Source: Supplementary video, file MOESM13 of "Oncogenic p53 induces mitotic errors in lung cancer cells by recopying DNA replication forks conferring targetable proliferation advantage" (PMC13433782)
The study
The authors compare human lung cancer cells that carry mutant p53 with matched cells depleted of it, and test how mutant p53 affects DNA replication, cell division and the response to checkpoint kinase inhibitors.

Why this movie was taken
It is one of a set filming H1975 cells, with or without p53 depletion, given vehicle, an ATM inhibitor, a Chk1 inhibitor or both. These are mock-depleted control cells (shCT), which keep their mutant p53 (R273H), given both inhibitors (KU-60019 and MK8776; the figure legend gives 1 and 10 µM for 24 h, with filming afterwards). Cells stably express GFP-tagged histone H2B (green, marks chromatin). Left: green channel alone; right: the same field with green over what looks like a transmitted-light image. The figure legend gives 5 min per image, but the methods also mention 3 min; no clock or scale bar is seen in the frames supplied.

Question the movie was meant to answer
What happens to individual cells and their nuclei over time under both inhibitors, and do they enter and complete division?

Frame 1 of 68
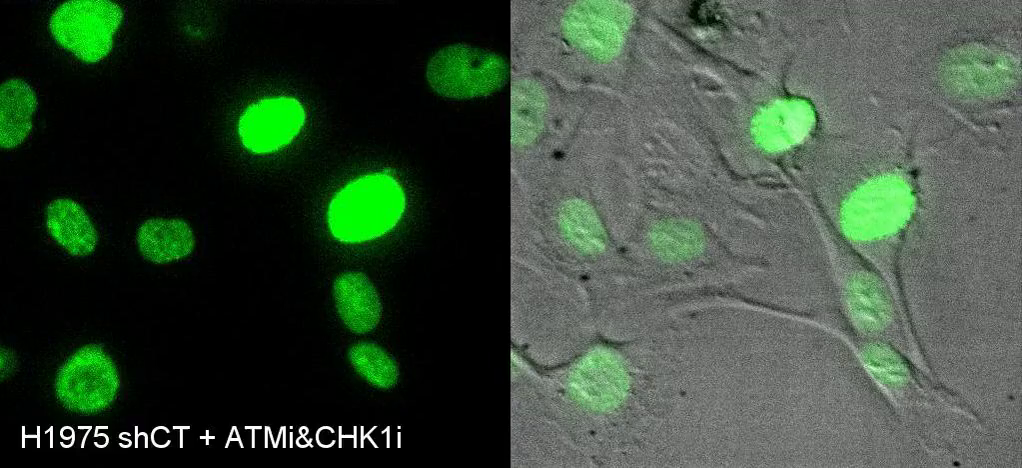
These H1975 lung cancer cells are all in interphase at the start of filming. H2B-GFP, built into nucleosomes, fills smooth-edged oval nuclei, some finely mottled with darker patches that are probably nucleoli. No nucleus shows condensed chromosomes or a metaphase plate, and the cells lie flat with long, thin processes rather than rounded up for division.

Normally, Chk1 restrains origin firing, stabilises replication forks and holds back CDK1 until DNA is copied, while ATM responds mainly to double-strand breaks. Blocking both should remove brakes on mitotic entry, even with damaged or incompletely replicated DNA. R273H p53 binds DNA poorly, so the usual p53–p21 arrest is probably weak as well. The movie therefore asks whether these mutant-p53 cells enter mitosis, and whether they separate their chromosomes cleanly.

If the legend's timing applies, the cells have already had about 24 h of drug, so this is not an untreated baseline. Two nuclei are far brighter than their neighbours, but uneven reporter expression could explain that, and saturation hides their chromatin texture; brightness alone cannot show DNA content or G2. The larger one carries a faint bump at its edge, possibly a nuclear bud or micronucleus. Two nuclei lie close together along one elongated cell region, and may be neighbours, recent sisters or one binucleate cell.

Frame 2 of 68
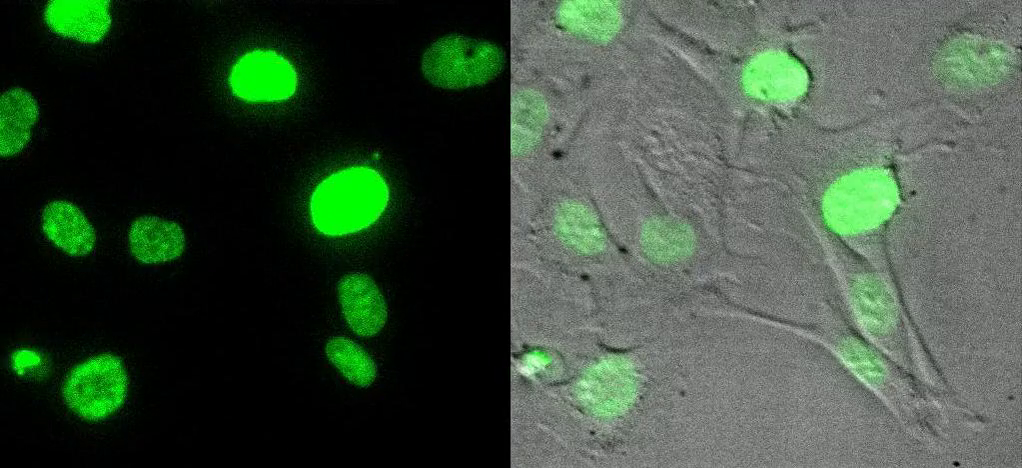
One cell at the left edge, beside the large lower-left nucleus, has packed its chromatin tightly. H2B-GFP there had been a dim, partly visible nucleus, probably the same cell; it is now a small, bright, irregular mass with a separate speck, inside what looks like a rounded cell. This could be mitotic condensation, with CDK1 freed by Chk1 inhibition and a chromosome piece off the main mass. Apoptotic collapse fits at least as well, since the mass is so small and lumpy; the next frames should decide.

The other nuclei remain in interphase, and their cells keep moving. The upper very bright nucleus has travelled a little over half its own length and flattened on one side, while its cell has pulled in its long process, consistent with migration. That is fast for one 5-minute step, so frames may be further apart.

The bump on the larger bright nucleus now lies clear of it, favouring a micronucleus or chromatin fragment over a bud, though its origin was not seen.

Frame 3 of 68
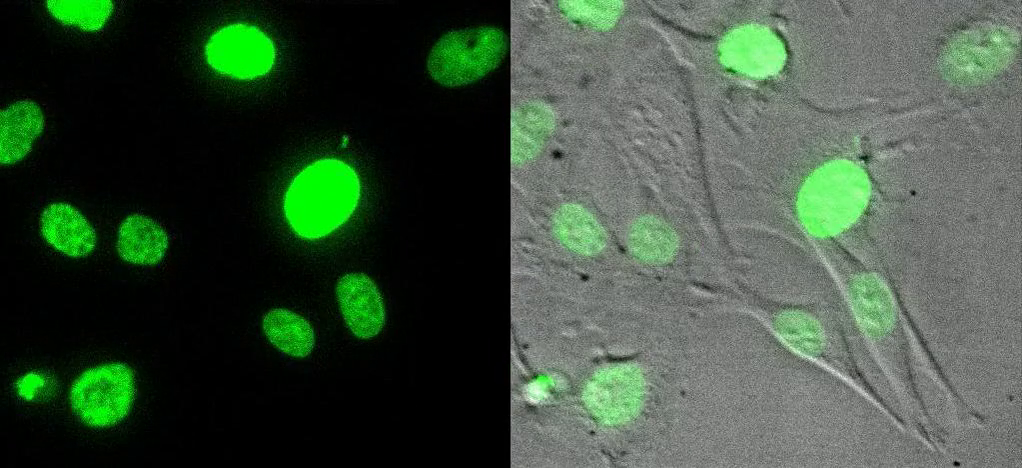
The two nuclei that shared one elongated region belong to separate cells, which argues against a binucleate cell. The lower nucleus has travelled more than its own length away from its partner, and its cell trails a long process behind it, while the other nucleus stays almost in place within its own spindle-shaped outline. They could still be sisters or simply neighbours. Such movement suggests their adhesion and actomyosin machinery still works despite both inhibitors.

The condensed cell at the left edge has formed no metaphase plate or paired daughter masses. Its H2B-GFP remains a small, lumpy clump in a compact, refractile body, which shifts the balance towards apoptotic collapse, although a disordered mitosis is not excluded.

The small H2B-positive fragment has moved with the larger bright nucleus, consistent with a micronucleus in the same cell, though it lies near the cell edge and could be attached debris. The upper bright nucleus has rounded out again, so its flattening was reversible. No other cell has entered mitosis.

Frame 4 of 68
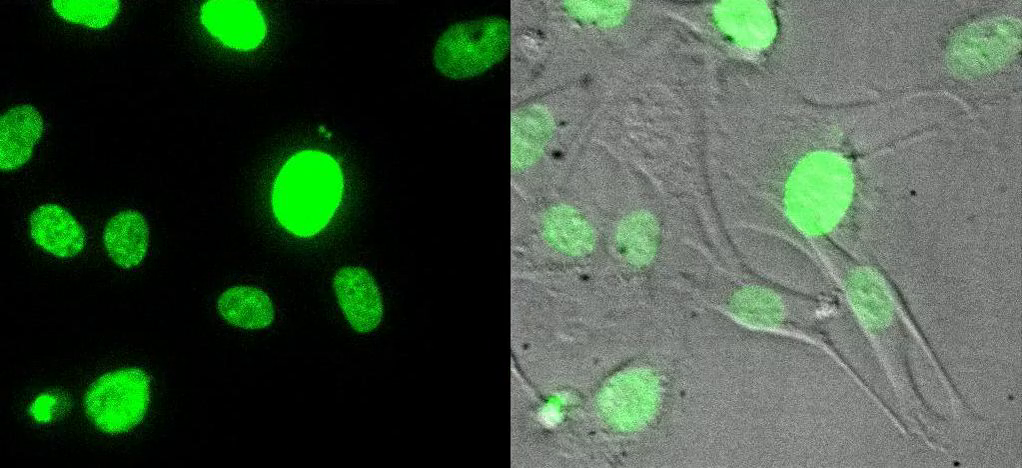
The condensed cell at the left edge now looks more like a dying cell than a dividing one. Its H2B-GFP stays a small, lumpy, very bright clump of nearly unchanged size with a dim haze beside it, in a refractile body much smaller than its neighbours, and no plate or paired daughter masses have formed. That fits chromatin collapse in apoptosis, though whether a failed mitosis came first is unknown.

The H2B-positive fragment above the larger bright nucleus now resolves into two specks, and both have kept pace with that nucleus. This strengthens the case for micronuclei or chromatin fragments in the same cell. The fragment may have split, or two pieces may simply have turned into view.

The lower of the two formerly adjacent cells has carried its nucleus most of another nuclear length away, drawing out its trailing process, so migration persists. The large lower-left nucleus looks brighter and less mottled, but without distinct chromosomes or cell rounding this is not evidence of prophase. No cell has clearly entered mitosis.

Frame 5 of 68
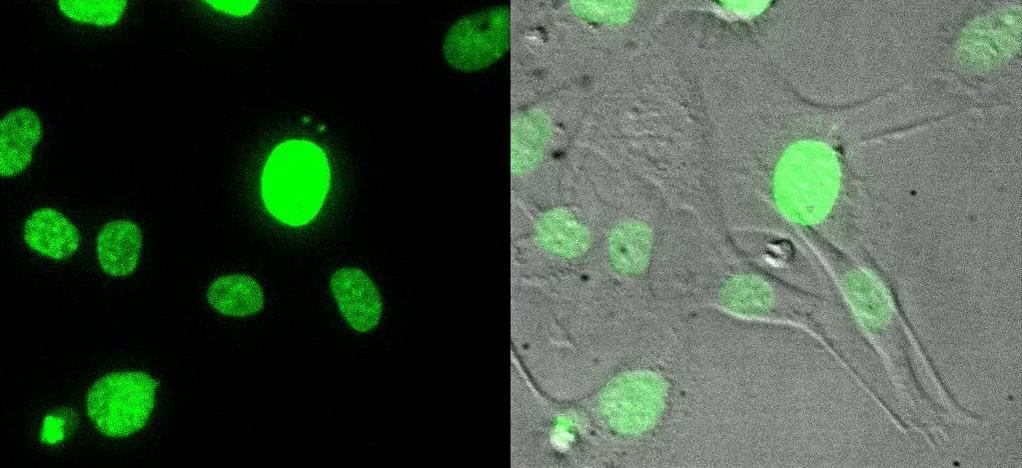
The two H2B-positive specks beside the large bright nucleus have drawn clearly apart while still travelling with it, so they are separate bodies, not one fragment. Both probably sit in that cell's cytoplasm as micronuclei or chromatin pieces, small enough to be shifted independently by the cytoskeleton. They would fit an earlier faulty segregation, which this movie does not show, and the drug cannot be assigned as the cause.

The large lower-left nucleus now carries a small pointed projection on its edge, possibly a nuclear bud or envelope bleb; a transient fold is equally possible until it persists. Its chromatin remains mottled and uncondensed, so it is still in interphase.

The dying cell's H2B-GFP stays a compact, blocky clump with dim signal beside it, again without a plate or daughter masses. The lower migrating cell's nucleus has paused, whereas the upper bright nucleus is moving out of view. No cell has visibly entered mitosis.

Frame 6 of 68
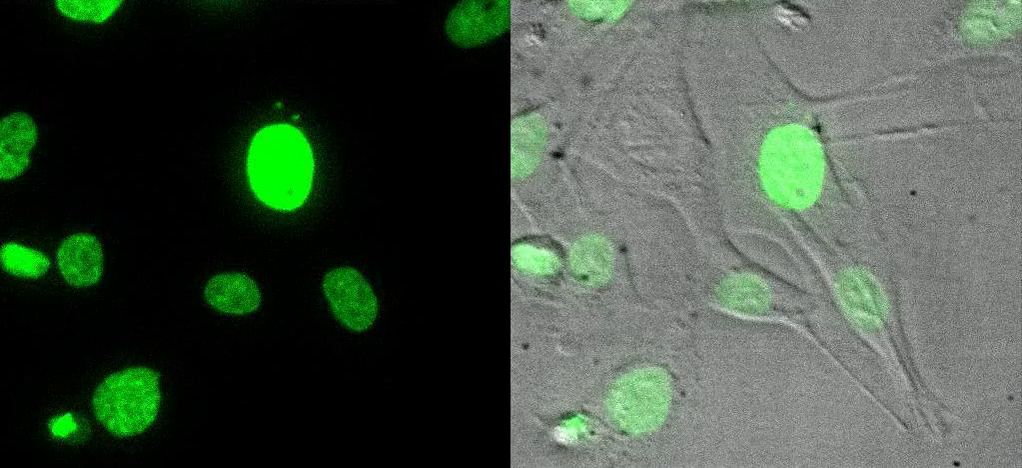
The left cell of the close pair near the left edge is rounding up, and its chromatin has become more compact. Its H2B-GFP, mottled and oval one frame ago, is now a narrower, much brighter body with little visible texture, and a dark rim surrounds the cell. This could be early mitosis, with CDK1 activity driving condensation and cortical tension rounding the cell. However, neither separate chromosomes nor a clear metaphase plate can be seen. Early apoptosis, or simple retraction that turns and thickens the nucleus, would also fit. Its neighbour has moved towards it but keeps interphase chromatin.

The large lower-left nucleus has lost most of its pointed projection and keeps only a slight corner, which favours a transient envelope deformation over a stable bud. The two specks still accompany the large bright nucleus as it moves, now with one near its edge, consistent with micronuclei. The dying cell's chromatin remains a small, dense clump without daughter masses.

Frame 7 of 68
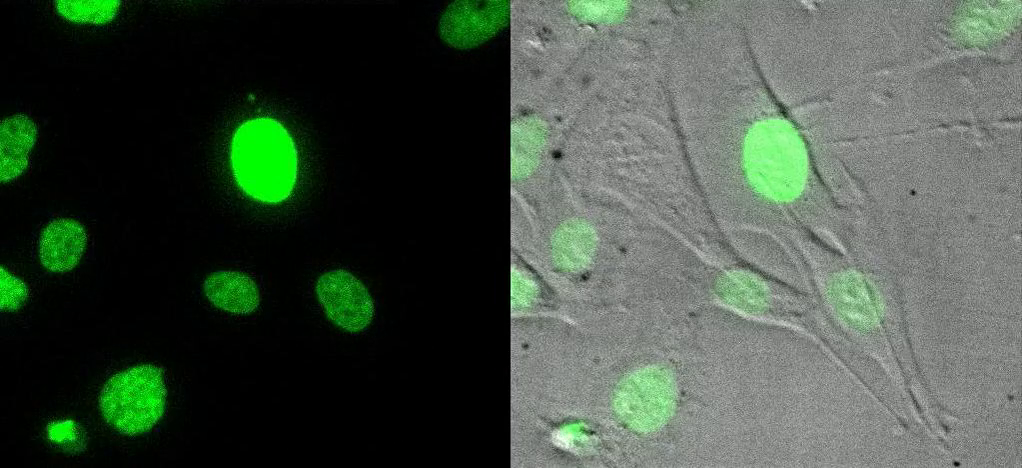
The cell that had rounded up at the left edge has relaxed again, so last frame's possible mitotic entry now looks wrong. Its H2B-GFP is dimmer and mottled again in a broader nucleus, and the dark rim has given way to a flatter outline with thin processes. Chromatin committed to mitosis or apoptosis would not normally loosen this way. A brief actomyosin contraction, squeezing or tilting the nucleus so that it looked thicker and brighter, is the likelier cause, although part of the nucleus is now out of view. Its neighbour has moved away, with interphase chromatin.

The upper left-edge nucleus keeps a notch that makes it look bilobed; this could be an irregular envelope or two overlapping nuclei. The large bright nucleus keeps moving with at least one speck clearly beside it, consistent with a micronucleus. The dying cell still holds a compact clump with dimmer signal alongside. No cell has visibly entered mitosis, even with both kinases inhibited.

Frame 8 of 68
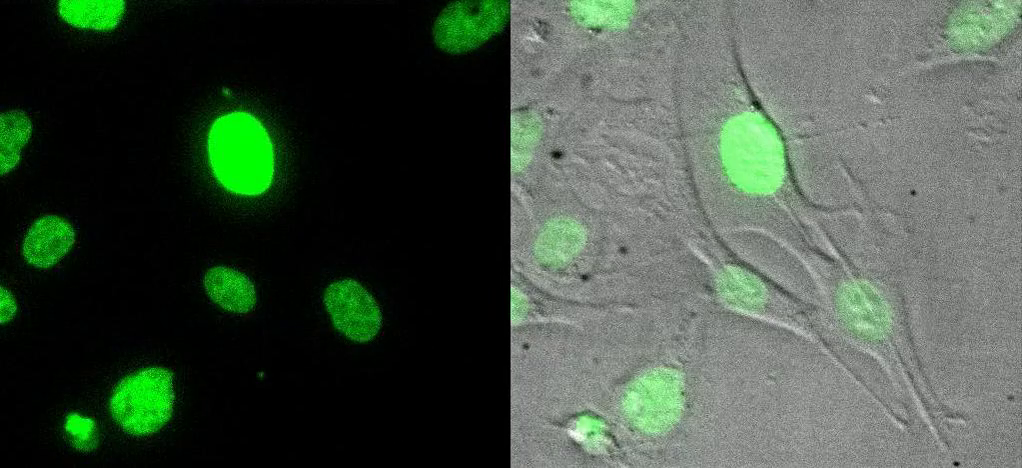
The very bright cell is still migrating in interphase. Its nucleus has moved about a quarter of its length away from the two cells below, and the long process that trailed sideways has mostly gone, leaving a smooth, curved cell edge drawn close around the nucleus. This fits actomyosin pulling in the rear as the front advances. Its H2B-positive specks have kept pace with it but now appear as one elongated body, probably because the two lie against or over each other.

The dying cell's chromatin is now a lobed clump against a rounder, dimmer body, which suits continuing apoptotic breakdown. A separate faint speck has appeared between cells, probably drifting debris, as no cell body clearly encloses it.

The large nucleus beside the dying cell has a more angular outline, but its chromatin stays uncondensed. The cell that relaxed last frame is leaving view without condensing again, and no cell has visibly entered mitosis.

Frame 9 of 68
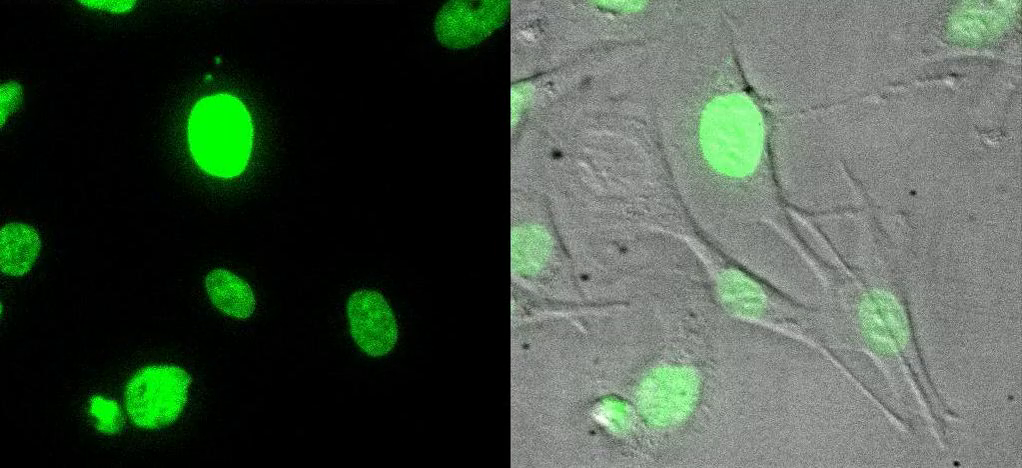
The two H2B-positive specks are both still with the very bright cell and now sit clearly apart again, ahead of the nucleus on the side it is moving towards, having kept pace with it. That repeated co-movement, while their spacing changes, supports micronuclei or chromatin fragments carried in this cell's cytoplasm, though neither a surrounding envelope nor their origin can be seen.

The dying cell has come to lie against the large lower-left nucleus. Its H2B-GFP is still a blocky clump with dimmer signal beside it, in a small refractile body, consistent with a loosely attached apoptotic remnant being dragged by its neighbour. Engulfment is possible but not shown. The large nucleus still carries a small corner on the same shoulder as before, yet its chromatin stays uncondensed.

Several cells at the left and upper edges are partly out of view in interphase, so they may not be followed further. No cell has visibly entered mitosis.

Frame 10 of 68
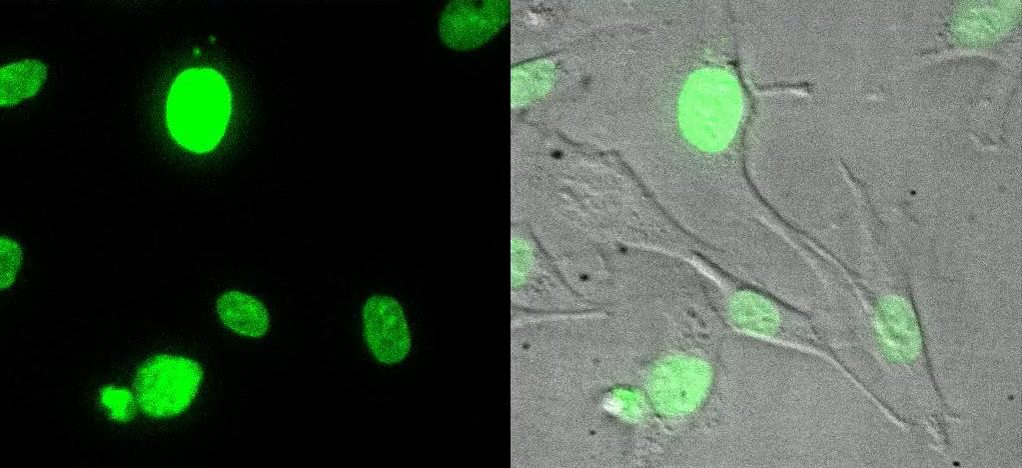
The dying cell is being carried along by its neighbour. Its H2B-positive clump and the large lower-left nucleus have shifted by about the same distance in the same direction, still touching, which strengthens the case for a remnant stuck to that cell. Engulfment would also produce this and remains unproven. The large nucleus has rounded off the corner it carried on one shoulder for several frames, so that projection was probably an envelope deformation under cytoskeletal force, not a stable bud.

The very bright cell keeps migrating, with both specks still ahead of its nucleus. Its long side process has shortened to a blunt stub, consistent with lost adhesion and actomyosin-driven retraction as the cell advances.

At the left edge, a nucleus that is probably the upper one seen before has come further into view, as a smooth, mottled interphase oval. The cell below it continues outward. No cell has visibly entered mitosis.

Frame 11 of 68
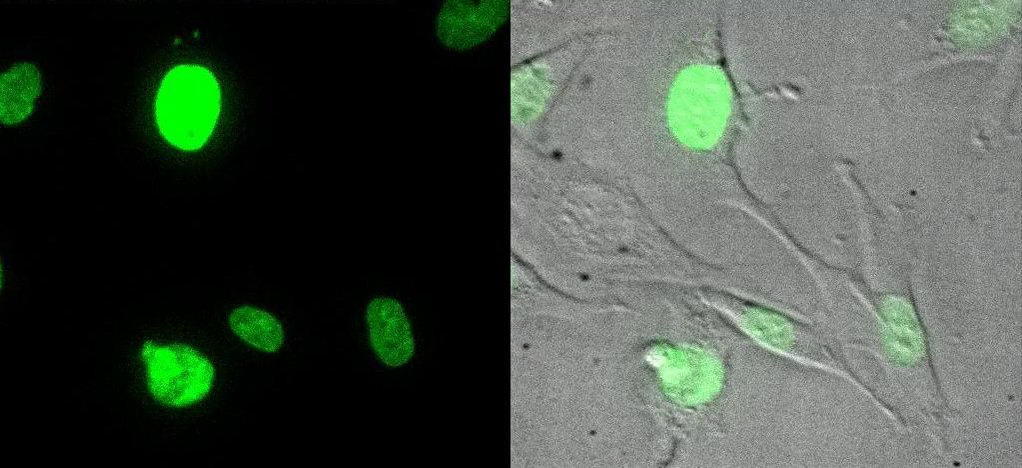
The dying cell's remnant has ridden up over the edge of its neighbour. Its H2B-positive clump, which lay beside the large lower-left nucleus, now overlaps that nucleus's upper margin, with a small lobe sticking out and the refractile body sitting at the same spot. The bright wedge within the nucleus is therefore probably the two signals superimposed, not new condensation; the remaining chromatin is mottled and uncondensed. The remnant could be lying on the cell's surface, drawn over it by membrane and cortical flow, or being engulfed. A single projection cannot separate these.

The very bright cell advances slightly with both specks still ahead of its nucleus, and its side stub has broken into a beaded remnant, consistent with continued retraction. The upper left-edge nucleus shows its notch again, so this indentation recurs in what is probably the same nucleus.

A broad, flat cell between them has a visible nucleus but no H2B-GFP, so reporter signal does not account for every cell. No cell has visibly entered mitosis.

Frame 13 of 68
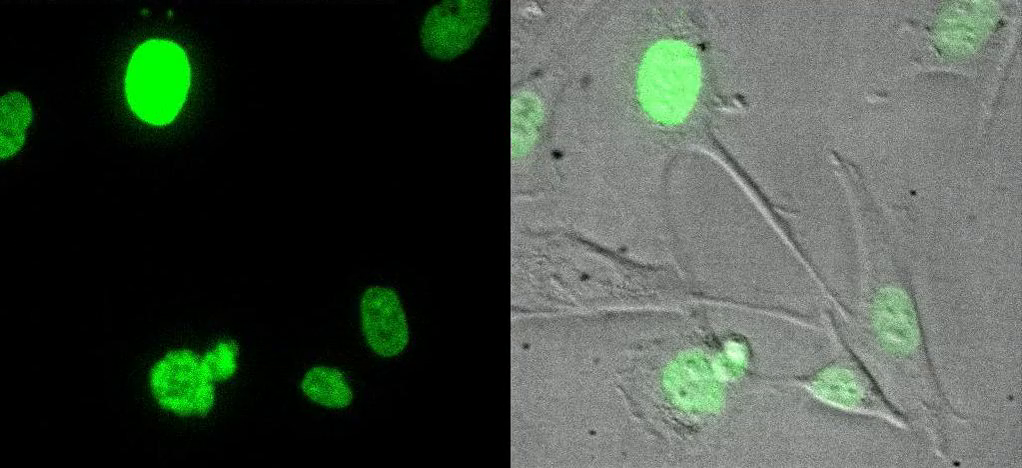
The dying cell's remnant has crossed to the other side of its neighbour. Its H2B-positive clump passed from the left shoulder of the large lower nucleus, over its upper margin, to the opposite side, where it protrudes as a lobed, refractile body. That nucleus barely moved, so the remnant is not rigidly fixed to it. Membrane or cortical flow could have carried it, or the migrating spindle cell's tail, which reaches back to this spot, could have pulled it; engulfment remains unproven. The bright wedge has left the nucleus with it, supporting superimposition; the exposed chromatin is mottled, uncondensed and irregularly outlined.

The spindle cell moved little at first, then carried its nucleus more than its own length away, leaving a thin tail, consistent with stick-and-release migration. The very bright cell advances with both specks ahead of its nucleus, and its rear process has straightened, probably under tension. No cell has visibly entered mitosis.

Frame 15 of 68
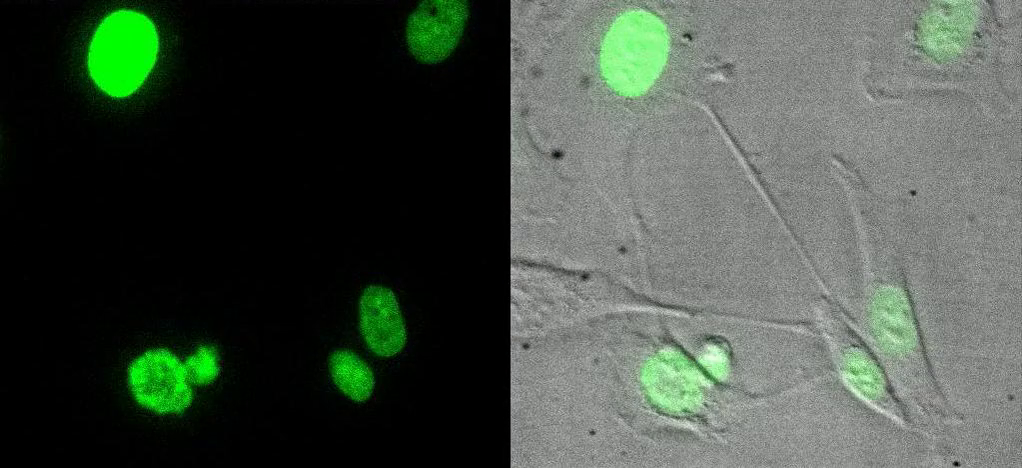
The dying cell's remnant is travelling with its neighbour again. Its H2B-positive clump and the large lower nucleus have shifted in the same direction, staying in contact, so after crossing over the nucleus the remnant has held its new position. This favours attachment to, or uptake by, that cell, without separating the two. The spindle cell's thin tail still reaches towards them but is now bowed, so it is unlikely to be pulling the remnant. The large nucleus is coarsely mottled, but its cell remains spread, so this is not evidence of prophase.

The spindle cell has brought its nucleus back beside its former neighbour and turned it parallel to the cell's long axis, as happens when a narrow cell body guides and squeezes the nucleus.

The very bright cell keeps advancing while its rear process thins, probably stretched by a lasting distal adhesion. Its two specks have passed out of view, as has the notched left-edge nucleus, so neither can be followed. No visible cell has entered mitosis.

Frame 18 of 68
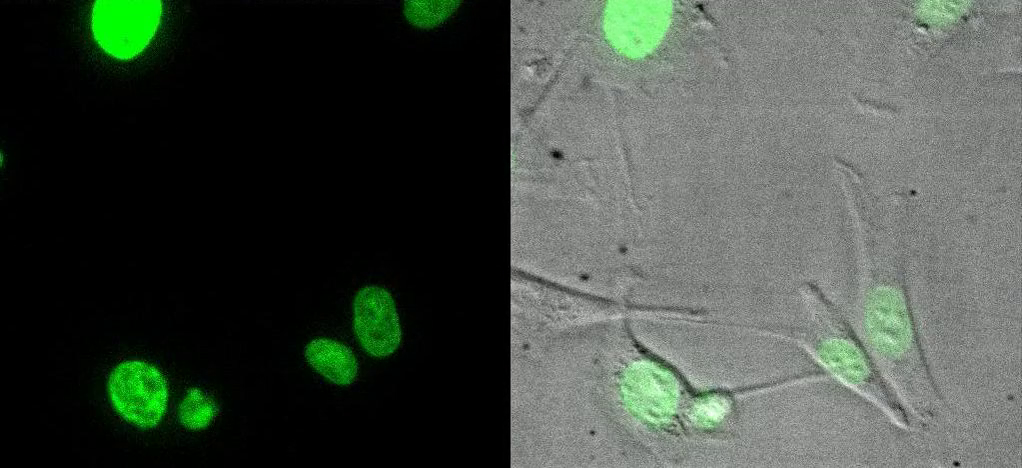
Two cells have let go of their trailing ends and moved off faster. The very bright cell hardly advanced while its long rear process still reached the spindle cell. Once that process had gone, leaving a short stub beside the spindle cell, its nucleus moved steadily away and is now partly out of view. The upper right cell likewise lost its trailing edge, left a small strand behind and sped up. Rear adhesion was probably limiting both, with stored tension and actomyosin contraction driving the advance after release.

The dying cell's H2B-positive clump now stands off from the large lower nucleus. The gap lies between chromatin bodies, not clearly between cells: the large cell's dark upper border still runs across to the remnant, so surface attachment and uptake both remain possible. The thin strand from the spindle cell has straightened and meets this same border, so it may also have pulled on the remnant. The clump looks dimmer and looser, from continued breakdown or a focus change.

The large nucleus has rounded again, with coarse, uncondensed chromatin. No visible cell has entered mitosis.

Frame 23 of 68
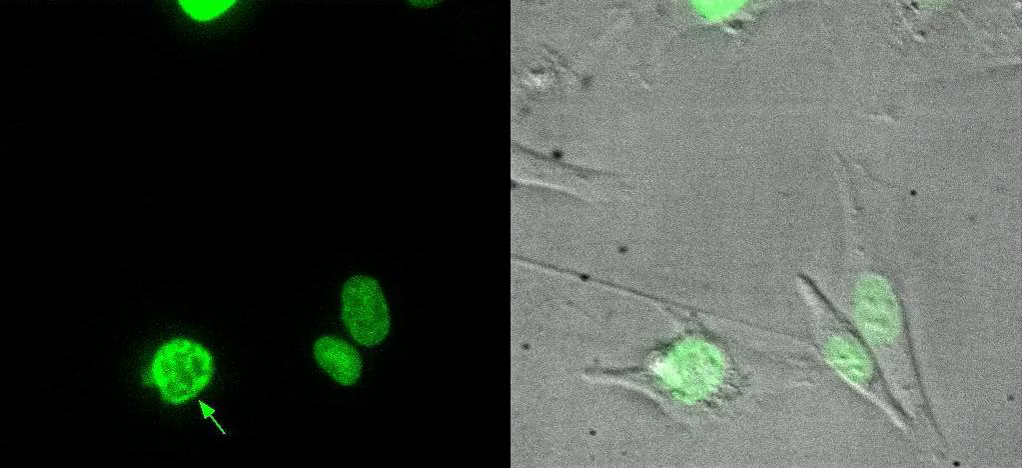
The large lower cell is probably starting to enter mitosis, the first convincing candidate here. Its H2B-GFP has gathered into coarser, brighter strands and clumps, many along the rim of a nucleus that has become almost circular, while the cell has drawn in around it, leaving short spiky fibres and one longer process. Condensation together with retraction suits prophase, with CDK1 driving condensin activity, loosening adhesions and raising cortical tension. The authors' arrow, added over the last two frames, marks this cell but does not name the event. No separate chromosomes or plate are visible, and early apoptosis or simple retraction remain possible.

The dying remnant has crossed back over this nucleus to the far side, away from the spindle cell's tail, which stayed attached to the large cell and then thinned and disappeared. Tail pulling therefore cannot explain this move; attachment to, or uptake by, the large cell is again more plausible. The spindle cell and its neighbour stay in interphase.

